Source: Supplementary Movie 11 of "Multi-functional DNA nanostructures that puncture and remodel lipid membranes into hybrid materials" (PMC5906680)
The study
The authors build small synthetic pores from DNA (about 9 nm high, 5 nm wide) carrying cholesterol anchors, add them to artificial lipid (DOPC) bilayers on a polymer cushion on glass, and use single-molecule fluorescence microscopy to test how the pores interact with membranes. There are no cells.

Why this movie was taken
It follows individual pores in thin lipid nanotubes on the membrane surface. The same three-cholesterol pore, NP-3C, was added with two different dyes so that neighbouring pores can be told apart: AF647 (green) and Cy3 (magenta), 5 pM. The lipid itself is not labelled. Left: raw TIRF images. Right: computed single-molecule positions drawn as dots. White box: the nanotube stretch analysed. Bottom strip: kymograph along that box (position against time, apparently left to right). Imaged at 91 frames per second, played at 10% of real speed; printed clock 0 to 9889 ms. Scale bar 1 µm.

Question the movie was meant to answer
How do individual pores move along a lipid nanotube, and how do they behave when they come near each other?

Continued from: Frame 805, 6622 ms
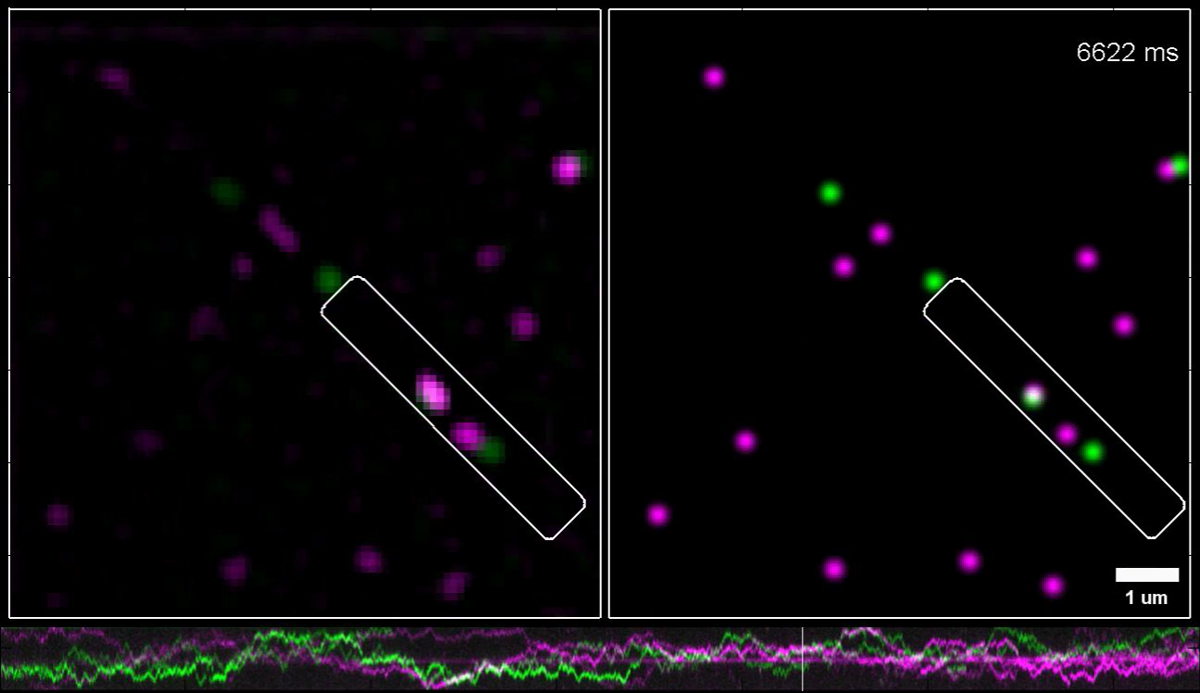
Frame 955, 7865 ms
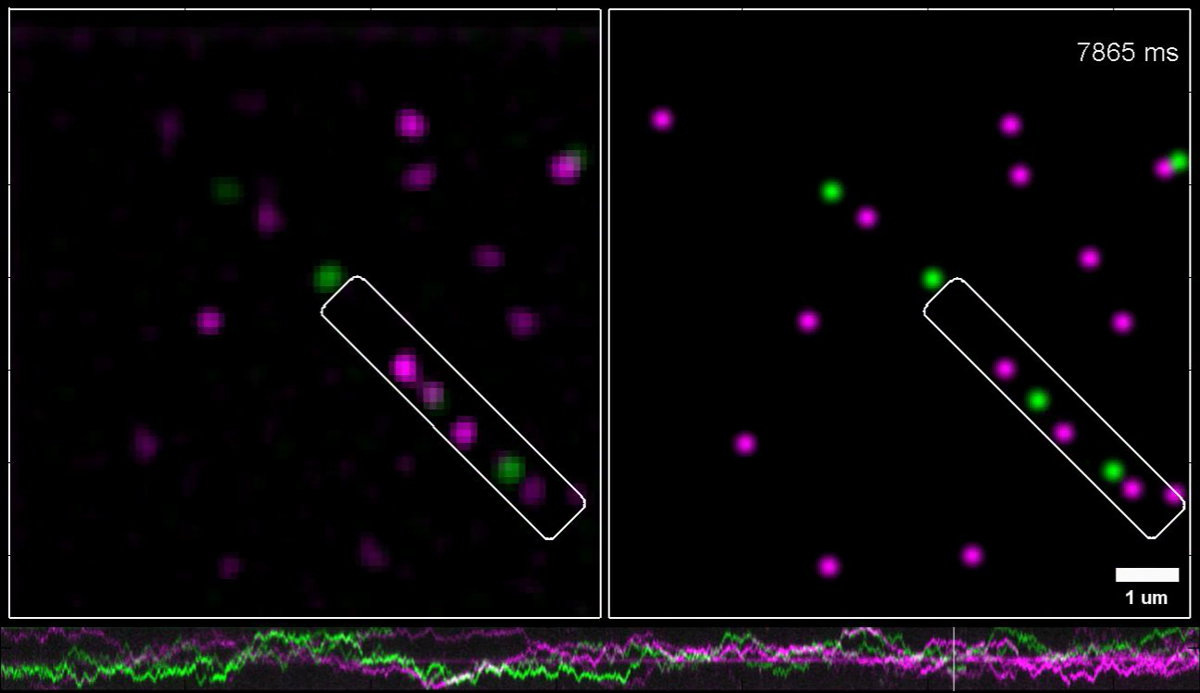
This interval gives the clearest sign that two roaming pores change order, and again their association is reversible. The inner AF647 pore leaves the crowd alone by 6820 ms. From about 6950 to 7320 ms an AF647 pore stays near one Cy3 pore close to the tube's upper end, overlapping it at 7051 and 7249 ms, but the two repeatedly come apart by about 0.4–0.5 µm. The AF647 pore is the inner one at 7095 ms, the outer one at 7150 and 7270 ms, and the inner one again by 7348 ms. No stationary Cy3 pore lies there to confuse the order, so the two probably slipped past each other several times. By 7447 ms they are more than 1 µm apart. Weak cholesterol-mediated attraction could prolong such a stay, as could repeated chance meetings.

The very bright Cy3 spot at 7249 ms was probably roaming Cy3 over the stationary pore, because Cy3 signal is spread over several positions by 7447 ms.

By 7667 ms an elongated AF647 signal, probably both pores, lies between an inner roaming Cy3 pore and the stationary one. By 7865 ms one AF647 pore is about 1.7 µm further outward, beyond the stationary pore but still inward of the outermost Cy3. That is fast for 0.2 s, but possible as a large thermal excursion.

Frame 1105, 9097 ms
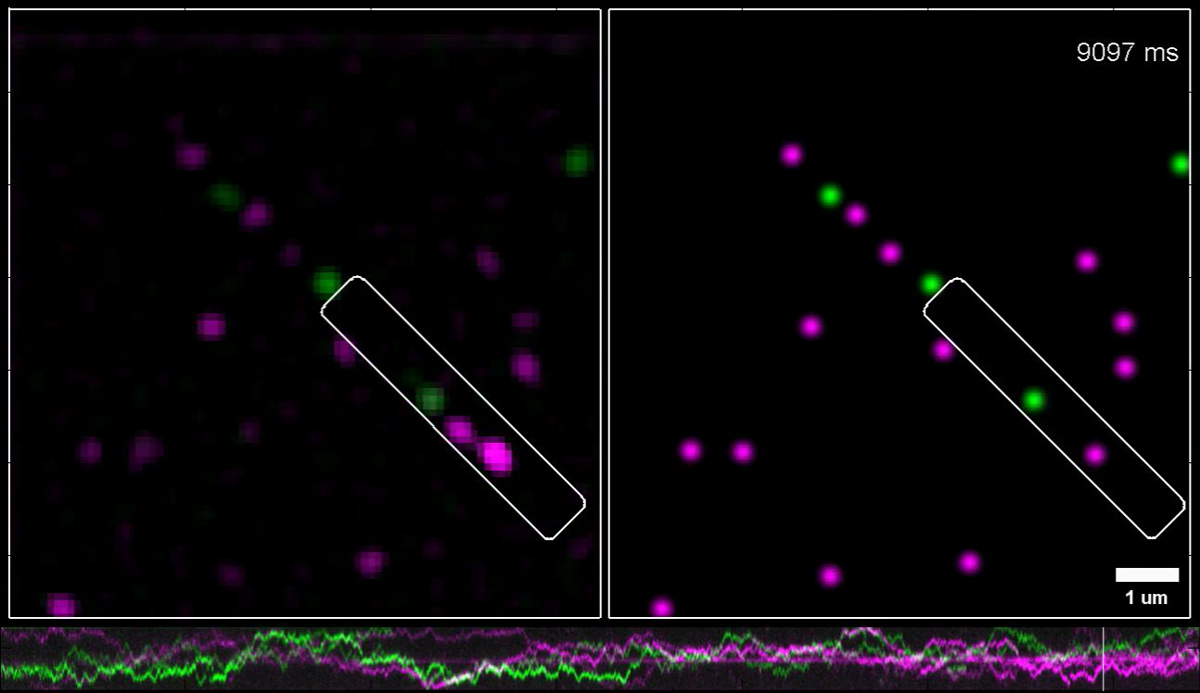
The roaming Cy3 pores repeatedly compact around the stationary one and spread while AF647 pores move through them, so crowding still creates neither a fixed aggregate nor a blockage. Both AF647 pores were outward of the innermost Cy3 pore at 7865 ms; by 8283 ms one lies about 1 µm inward of it near the tube's upper end, so it has probably slipped past. It drifts back to the crowd by 8679 ms. The Cy3 pores gather into one very bright spot at 8481 ms and spread again by 8899 ms.

One Cy3 pore comes up to the snagged AF647 pore just beyond the upper end at 8679 ms, then retreats. The Cy3 signal inside that end between about 8899 and 8976 ms is a different pore: it drifts in from the flat bilayer beside the box, crosses the tube's line and drifts out again. Other such visitors will also look like passengers when they cross. At 9097 ms further pores line up beyond the box, but the roaming Cy3 pores on both sides of that AF647 pore have kept turning back near it, so the path may be interrupted there.

The long-adjacent AF647–Cy3 pair away from the box has also lost its Cy3 signal by 9097 ms, through departure, blinking or bleaching, so it too offers no firm case for permanent binding.

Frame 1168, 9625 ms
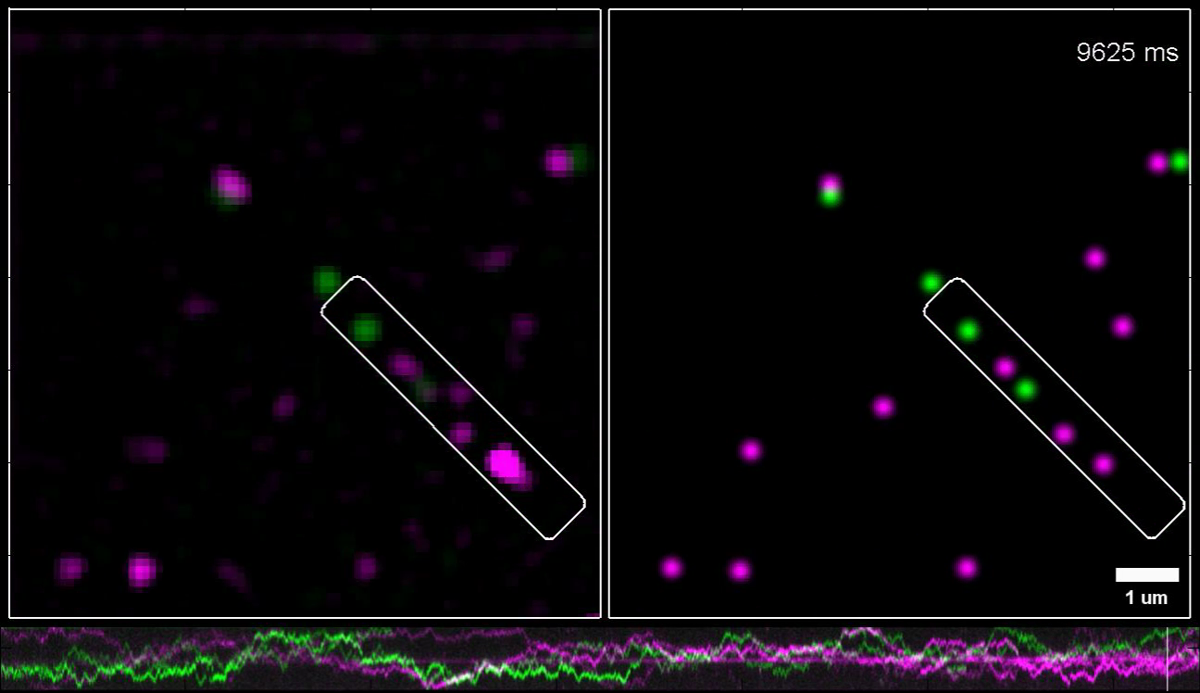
The pores keep exchanging order. The two AF647 pores, unresolved at 9097 ms, lie about 1 µm apart by 9372 ms, and the brighter drifts toward the tube's upper end. The dimmer overlaps Cy3 at 9372 ms but is about 0.8 µm from the Cy3 crowd by 9526 ms, another brief meeting. By 9625 ms a Cy3 pore lies between the AF647 pores, but it has not passed either of them along the tube. It wandered in the flat bilayer beside the box from about 9500 ms and came onto the tube's line from the side. Whether it joins the tube or only crosses beneath it cannot be told. The Cy3 crowd again compacts, spreads and regathers, so it remains loose.

Further along the line beyond the box, Cy3 signal disappears from the box side of the farther nearly stationary AF647 pore while a bright Cy3 spot on its other side moves in to overlap it by 9625 ms, which suggests that roaming pores can get by there too.

The distant AF647–Cy3 pair regains its Cy3 signal after 9097 ms, loses it again from about 9190 to 9320 ms and then has it back at the same place, probably blinking. The pair's steady offset of about 0.3 µm fits separate snagging better than direct binding.

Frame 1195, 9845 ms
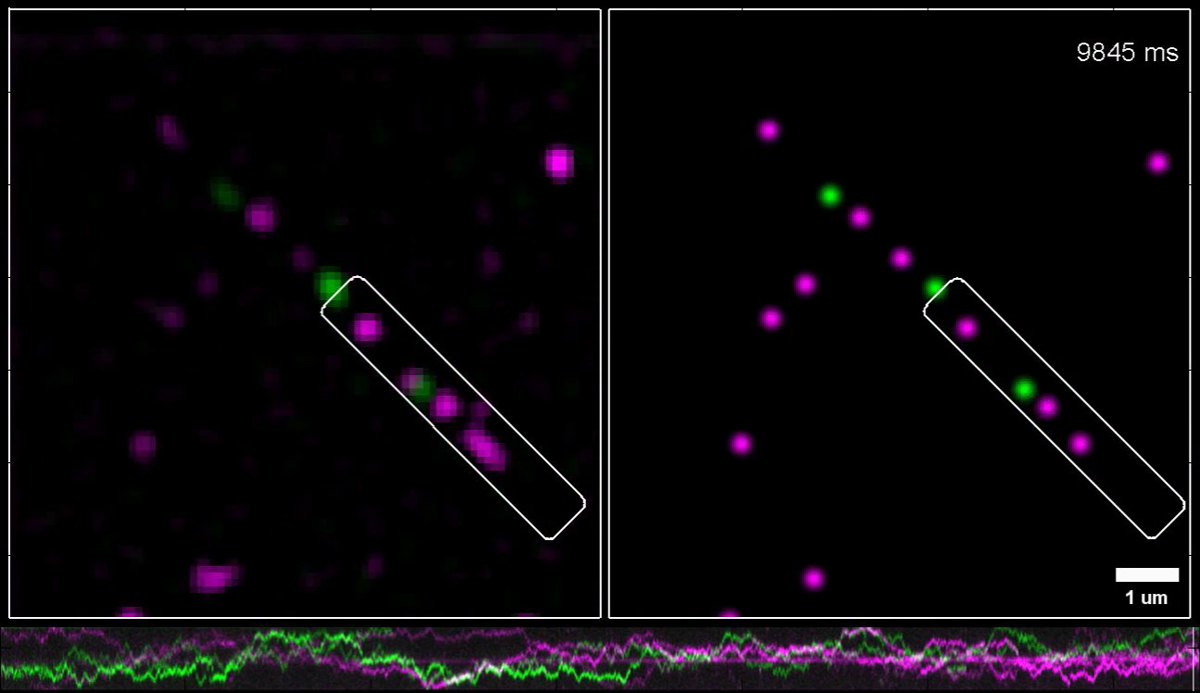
Thermal motion reshuffles the pores on timescales of tens of milliseconds, and again no meeting becomes a durable bond. The dimmer AF647 pore merges with Cy3 at the stationary site at 9691 ms but lies inward of the three resolved mid-tube Cy3 pores by 9724 ms. By 9768 ms it sits between the first two, about 0.6 µm further outward. At 9746 ms the first Cy3 pore is not resolved at its place, so either the AF647 pore slipped past it or that Cy3 pore moved out and came back past the AF647 pore; a Cy3 pore crossing from the flat bilayer is also possible, since several lie within about 0.5 µm of the tube's line. The AF647 pore overlaps Cy3 signal again at 9823 ms.

The brighter AF647 pore also meets a Cy3 pore, at 9768 ms. By 9845 ms it has come so close to the snagged AF647 pore at the upper end that the two are barely resolved, leaving Cy3 outward of it.

Beyond the box, Cy3 moves from overlapping the farther nearly stationary AF647 pore to its box side, with fainter Cy3 nearby. This probably reflects a roaming Cy3 pore getting past it.

The distant pair now loses its AF647 signal while Cy3 stays; bleaching, blinking or departure could explain that, so it does not test binding.

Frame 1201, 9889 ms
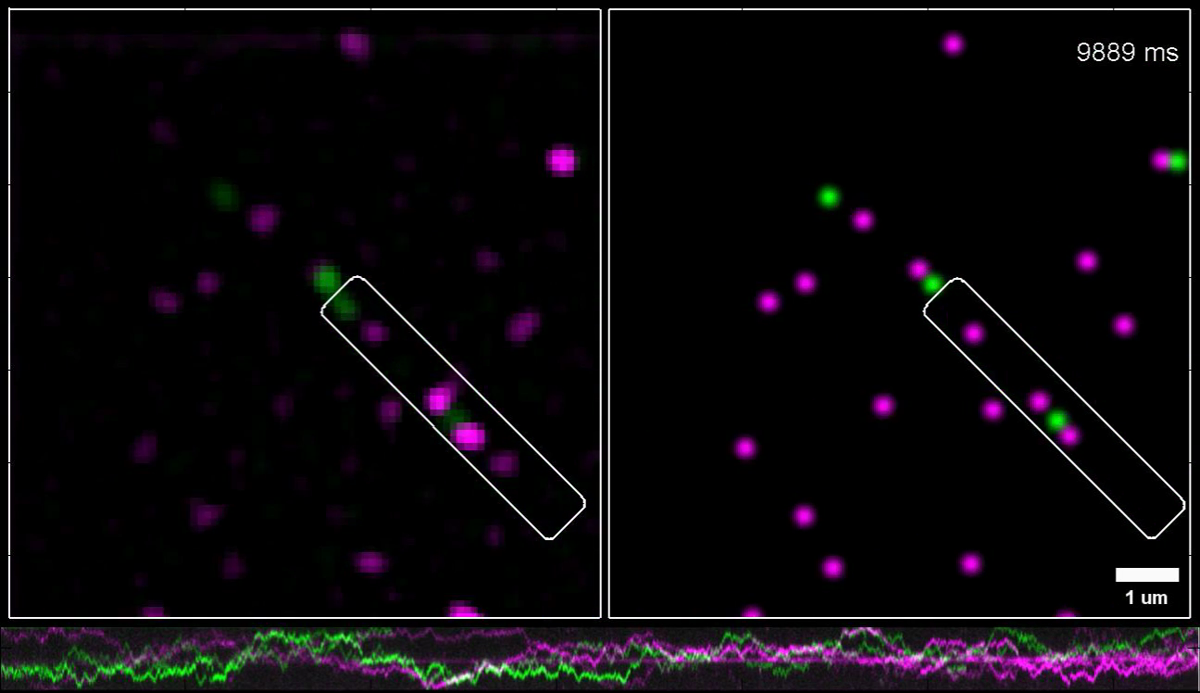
The recording ends with pores still moving around one another, and no cross-label pair in the tube is fixed. At mid-tube, the dimmer AF647 pore lies inward of a bright, unresolved Cy3 group at 9867 ms. By 9889 ms it sits between two bright Cy3 pores, about 0.75 µm outward of its 9845 ms position. One of the pores has probably slipped past another within about 22 ms, although a Cy3 pore could have come in from beside the tube. One Cy3 pore does lie increasingly off the tube's axis, perhaps leaving for the flat bilayer or simply crossing beneath.

At the upper end, the AF647 signal resolves into two pores about 0.5 µm apart. This supports the earlier reading that the free AF647 pore had met the snagged one, and shows that same-label meetings also come apart.

An AF647 position is again registered beside the distant Cy3 pore, so its earlier loss was probably blinking or weak detection.

Overall, frequent probable passing without durable attachment fits thermal diffusion on a tube wide enough for neighbours to pass.

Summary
Three cholesterols anchor each DNA pore in a fluid lipid bilayer, and thermal motion carries it along the membrane. On the unlabelled nanotube, roaming pores wander along one line and reverse often, spreading at roughly 1–1.6 µm²/s, so they meet repeatedly. At 0 ms an AF647 spot overlaps a Cy3 pore, but they separate by 319 ms. A mixed spot moves together from about 3700 to 3910 ms, breaks near 3930 ms, re-forms and separates by 4202 ms. An AF647–Cy3 pair stays close from about 6950 to 7320 ms, but comes apart several times and changes order. From about 5390 ms several Cy3 pores crowd the mid-tube, compacting and spreading while AF647 pores move among them, and the mixing continues to 9889 ms. One mid-tube Cy3 pore never leaves its site, and two AF647 pores beyond the upper end hardly move. Other Cy3 pores wander in the flat bilayer and cross the tube's line.

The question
The movie answers the question partly. Reversing, irregular tracks show clearly that pores move back and forth along the tube, as expected of thermal diffusion. The two labels show repeated order changes. The most useful are between roaming pores: between 616 and 715 ms, at about 2080–2145 ms, and between 7095 and 7348 ms, when the pair is resolved in both orders. Neighbours therefore probably slip past each other rather than block or stick durably. Away from the stationary pore, AF647–Cy3 overlaps mostly last no more than about 25 ms, the longest about 0.17 s. Crossings of the stationary Cy3 pore are weaker evidence, because it may lie beside or beneath the tube. Overlap does not prove contact, identities are lost in crowds, and pores crossing in the flat bilayer can mimic an order change. Brief attraction remains possible, and permanent binding of same-label pores is not excluded.

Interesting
First, the stationary pores lie about 0.06–0.1 µm to the side of the roaming pores' line. They may be snagged in the flat bilayer beside the tube, or on its flank. Roaming Cy3 pores pass the farther AF647 pore, but near the one at the upper end they turn back on both sides: Cy3 is almost never found on the line within about 0.2 µm of it. The tube may be interrupted or touch the bilayer there, or the pore may be part of an obstacle; I favour an interruption. Imaging labelled lipid would test this.

Second, the passenger list changes. AF647 falls from at least three pores to two and its signal roughly halves, while Cy3 signal in the box rises by about a third late on. Bleaching probably explains much of the first, entry from the outer end or the flat bilayer the second. Long recordings counting entries on tubes of different radius would help.

Third, a few runs look very fast, about 2.7 µm in 0.2 s by 2145 ms and 1.7 µm in 0.2 s by 7865 ms, against a typical 0.6–0.8 µm. Swapped identities may explain the first, a large thermal excursion the second; lipid flow is less likely because neighbours do not move together. More sparsely labelled tubes would separate these.

